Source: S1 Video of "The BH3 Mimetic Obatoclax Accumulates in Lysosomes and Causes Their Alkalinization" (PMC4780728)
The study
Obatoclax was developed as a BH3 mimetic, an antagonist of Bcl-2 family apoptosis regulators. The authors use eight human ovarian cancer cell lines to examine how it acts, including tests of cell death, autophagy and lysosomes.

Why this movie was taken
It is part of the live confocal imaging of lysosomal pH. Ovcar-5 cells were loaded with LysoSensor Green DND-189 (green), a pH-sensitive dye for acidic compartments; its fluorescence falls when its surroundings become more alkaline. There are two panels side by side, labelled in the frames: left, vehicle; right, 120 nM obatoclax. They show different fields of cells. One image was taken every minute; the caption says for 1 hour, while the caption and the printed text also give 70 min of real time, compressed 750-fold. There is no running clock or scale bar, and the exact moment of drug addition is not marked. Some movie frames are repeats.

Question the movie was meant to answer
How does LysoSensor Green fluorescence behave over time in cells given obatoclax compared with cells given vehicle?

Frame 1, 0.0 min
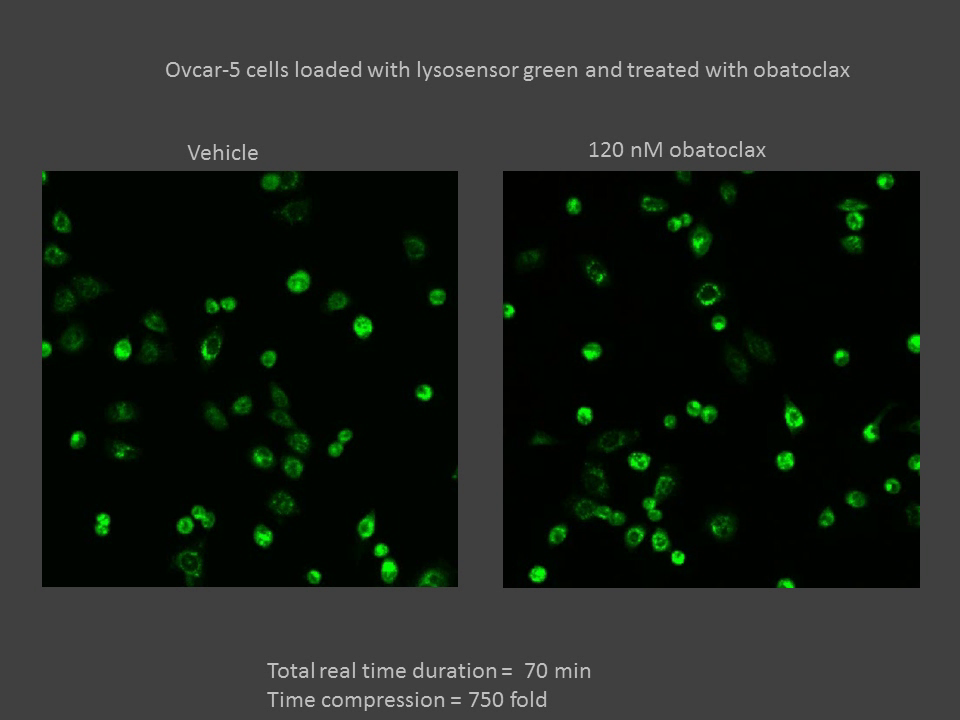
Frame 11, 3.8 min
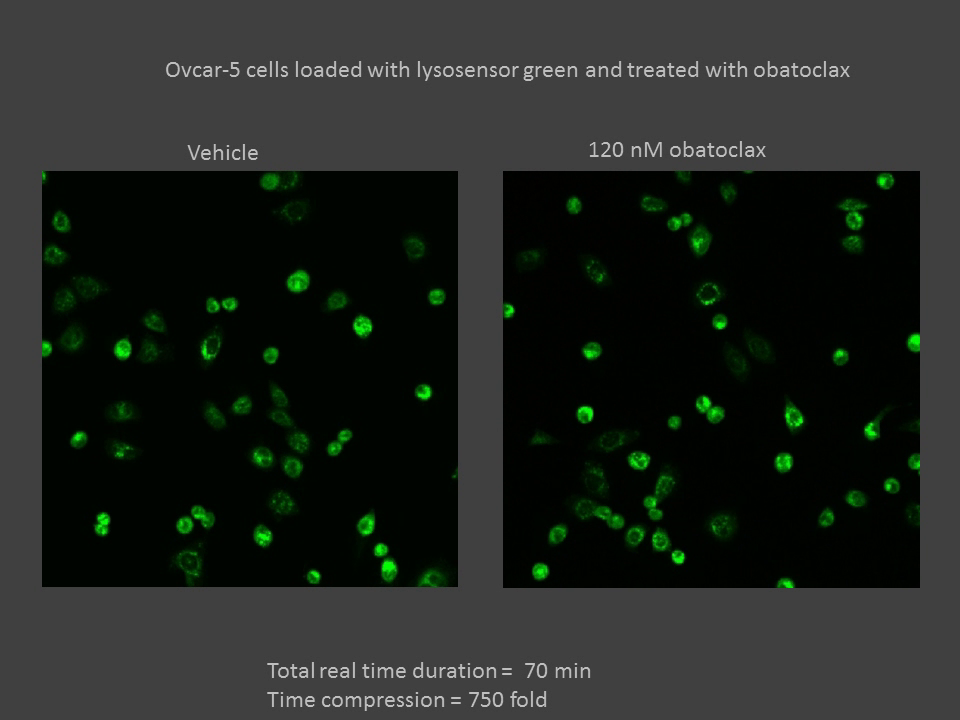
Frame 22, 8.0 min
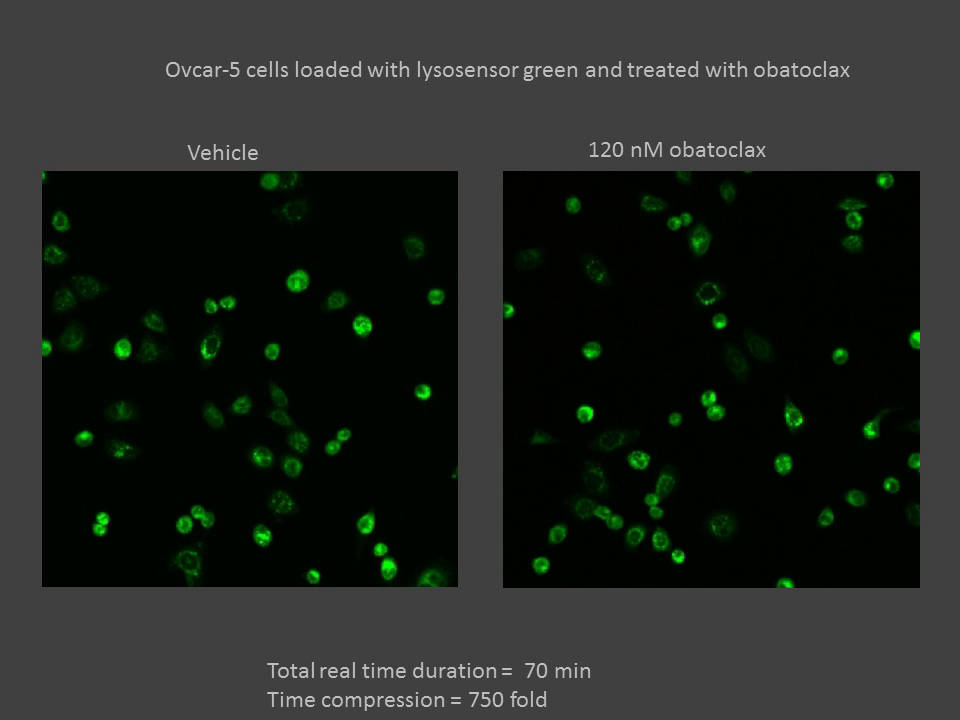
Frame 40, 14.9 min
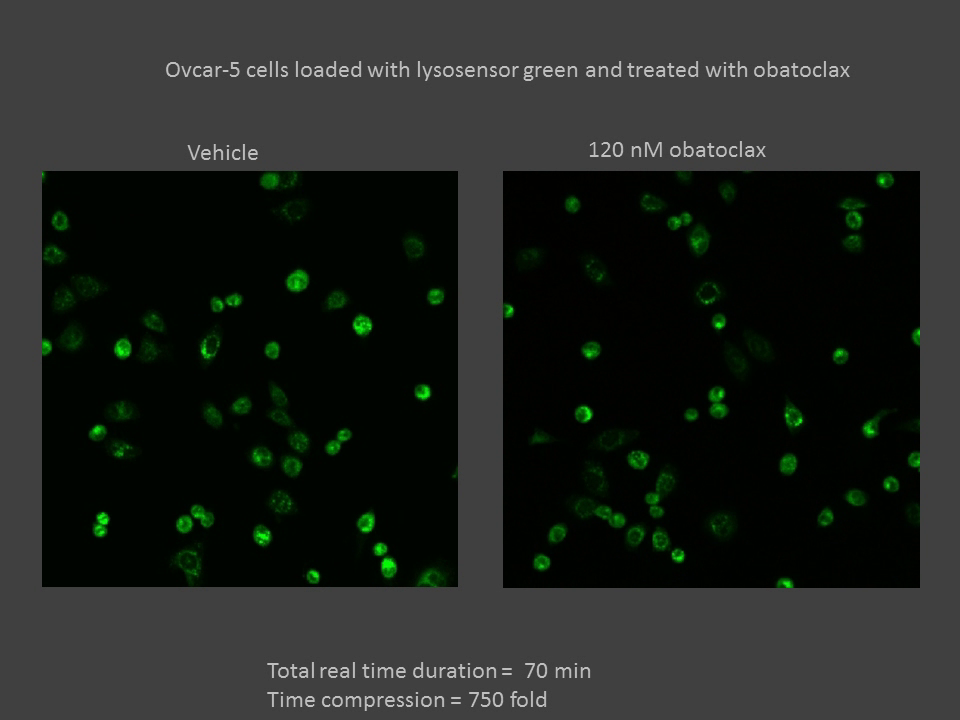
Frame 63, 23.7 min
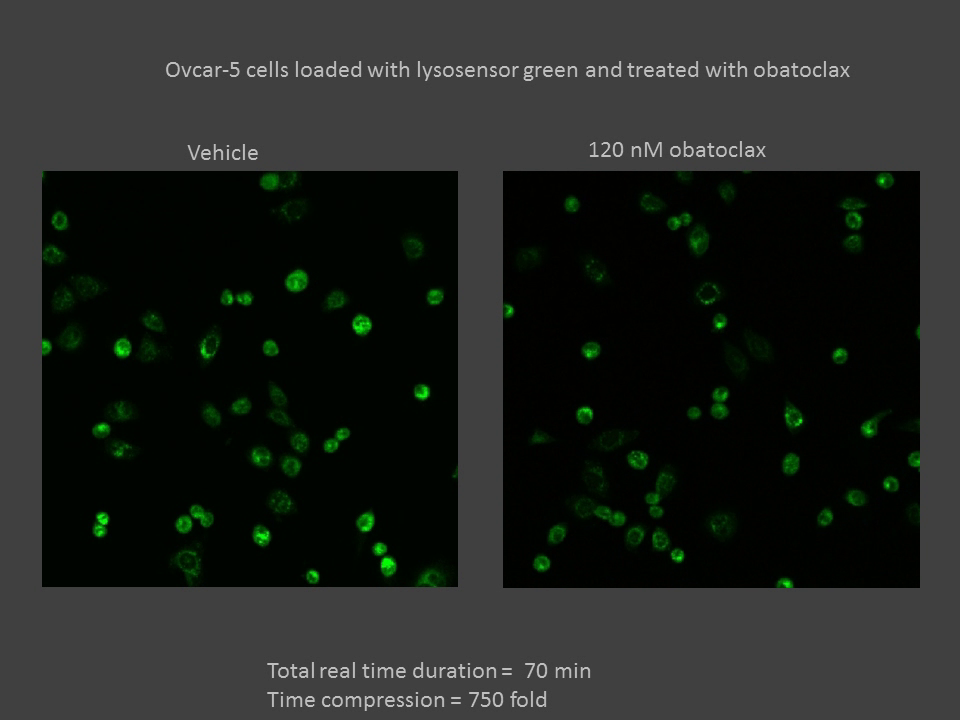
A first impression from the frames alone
Drug-specific loss looks two-phased: a fast early drop, a near pause, then a slow second fall to about 50-60 min. Dividing the treated percentages in my notes by the vehicle percentages gives about 0.93 at 3.8 min, 0.87 at 8, 0.85-0.87 at 15, 0.83 at 24, 0.79 at 32, 0.76 at 42, 0.71 at 50 and 0.69 at 60. This is not the single slowing curve I described: raw treated signal decelerates partly because the shared fade ends, while the drug excess keeps growing. An early proton leak or buffering event followed by slower drug accumulation or falling pump output could do this (inference). Values are rounded, from one field per condition, so the pause is the weakest part.

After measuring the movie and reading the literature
Drug dims lysosome dye fast, then slowly
Obatoclax-treated cells lose lysosome-dye signal fast for about ten minutes and then slowly for the rest of the hour, beyond the fade in untreated cells; the suspected pause between the two is not there for the population, and the movie cannot say why the loss slows.

Obatoclax is a basic drug that collects in lysosomes, and the movie asks whether it makes them less acid. The first reader divided the treated field by the vehicle field and saw a fast fall, a near pause at about 8-15 minutes, and a slow second fall.

What cannot be tested comes first. There is one field per condition, the addition time is unmarked, and the dye cannot separate pH from dye content. Replicates, doses and a ratiometric probe are absent, so the cause stays open.

The pause failed as a population feature. Fifteen of 22 stationary treated cells fell faster at 8-15 than at 24-42 minutes; seven did not. The mean ratio fell 0.84% per minute (95% interval 0.43-1.21) at 8-15 minutes, then 0.73, 0.56 and 0.43. The reader's curve would have been caught in 98% of resamples. A shoulder at 8-11 minutes appears in the small unsaturated-cell median but not in larger pixel regions. The later speed-up at 42-50 minutes comes mainly from brightening of the vehicle field.

The fast and slow parts held up. By 60 minutes treated signal was about 61-63% of that expected from vehicle. A slow linear loss on top of one exponential was needed in 16 of 22 treated raw traces but 1 of 21 vehicle traces. At 50-64 minutes 21 of 22 treated cells were still dimming against 6 of 21 vehicle cells. So the tail is not made by dividing by vehicle, though that division shapes it, and saturated starting cells may distort the first minutes.

I first thought the tail lay outside bright lysosome-like spots, because field spot signal looked flat after 24 minutes. The cell-level test did not support this: raw spot signal still fell in 19 to 21 of 22 treated cells at 24-42 minutes, and the spot-diffuse difference included zero. I withdraw it.

A single slowing process, with drug, pH and dye settling at different rates, explains the curve as simply as a leak followed by pump failure (inference). Both remain possible; the first needs fewer parts.

The paper reports a rapid fall within 15 minutes and shows 15-minute bars and 0 and 60 minute stills, with a base-trapping model, but no time course. The nearest paper opened, PMC5085168, imaged LysoTracker each minute for 40 minutes under obatoclax and saw rapid loss. What is left as new is only the numerical fast-then-slow shape in one Ovcar-5 field.

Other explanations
1. Two distinct lysosomal steps (early leak or buffering, later drug accumulation or falling pump output), about 0.2. For: two rates are present; the paper says obatoclax accumulates in lysosomes and is a described chloride ionophore. Against: no population pause; nothing separates two steps from one decelerating process.
2. One gradual pH rise through a nonlinear dye curve (S5A flat at pH 4.5-5, then steep), about 0.1. For: explains the slow first 2 min of the field total (1.2 then 2.3-2.6%/min). Against: does not alone explain slowing; saturation and drug arrival fit the start too.
3. Late loss outside the bright spots (dye redistribution), about 0.1. For: field punctate ratio is near flat at 24-42 min (0.10-0.14%/min at three radii) while diffuse falls 0.43-0.54. Against: within tracked cells the diffuse-minus-punctate difference includes zero in all four tests (e.g. 0.29 [-0.09, 0.73]); raw punctate signal falls in 19 and 21 of 22 treated cells at 24-42 min; averaging five images raises the punctate slope to 0.26-0.28.
4. Technical (bleaching mismatch, saturation, black level, vehicle correction), about 0.1. For: dim and bright vehicle pixels drift oppositely; 10 of 42 treated and 9 of 40 vehicle cells start saturated; treated background falls 2.3 to 1.1. Against: the raw treated tail exists without division by vehicle.
5. Quenching by obatoclax: low; the paper measured 104 +/- 6% in solution.

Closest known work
Nearest: PMC5085168 (opened, passages): thyroid cancer cells, 500 nM obatoclax, LysoTracker imaged every minute for 40 min, signal 'rapidly disappeared' while untreated puncta were stable. Same drug, similar design; different dye, cells and dose, and no rates or phases in the passages read. Left as new: only the numerical fast-then-slow shape at 120 nM in one Ovcar-5 field.
PMC4780728 (source, opened): same movie; 15- and 60-min endpoints only.
PMC4924745 (opened, passages): obatoclax trapped in lysosomes at 3 h; no minute-scale kinetics.
PMC8843317 (opened, passages): LysoTracker loss at 24 h.
PMC9989825 (opened, passages): other basic drugs raise lysosomal pH within 1 h; cytosol acidifies by 30 min and continues for 2 h.
PMC5678708 (opened, passages): model of pump number and proton permeability; no obatoclax in passages read.

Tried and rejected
WITHDRAWN from my first draft: that the late loss lies in diffuse signal and not in spots. The field top-hat result suggested it, but the cell-level test did not support it (14 and 11 of 22 cells had faster diffuse loss at 24-42 min for the two radii, 19 and 16 of 22 at 24-64; all pooled difference intervals include 0). The injected 0.5%/min extra fall was recovered in spots (0.82-1.03%/min), so the method responds, but it is not precise enough. Also rejected: integer background percentile, which made jumps in the ratio (replaced); a late sigmoid as a real second fall (unstable midpoint and vehicle step). Stage drift of 2-4 px by the end remains in fixed-pixel traces.

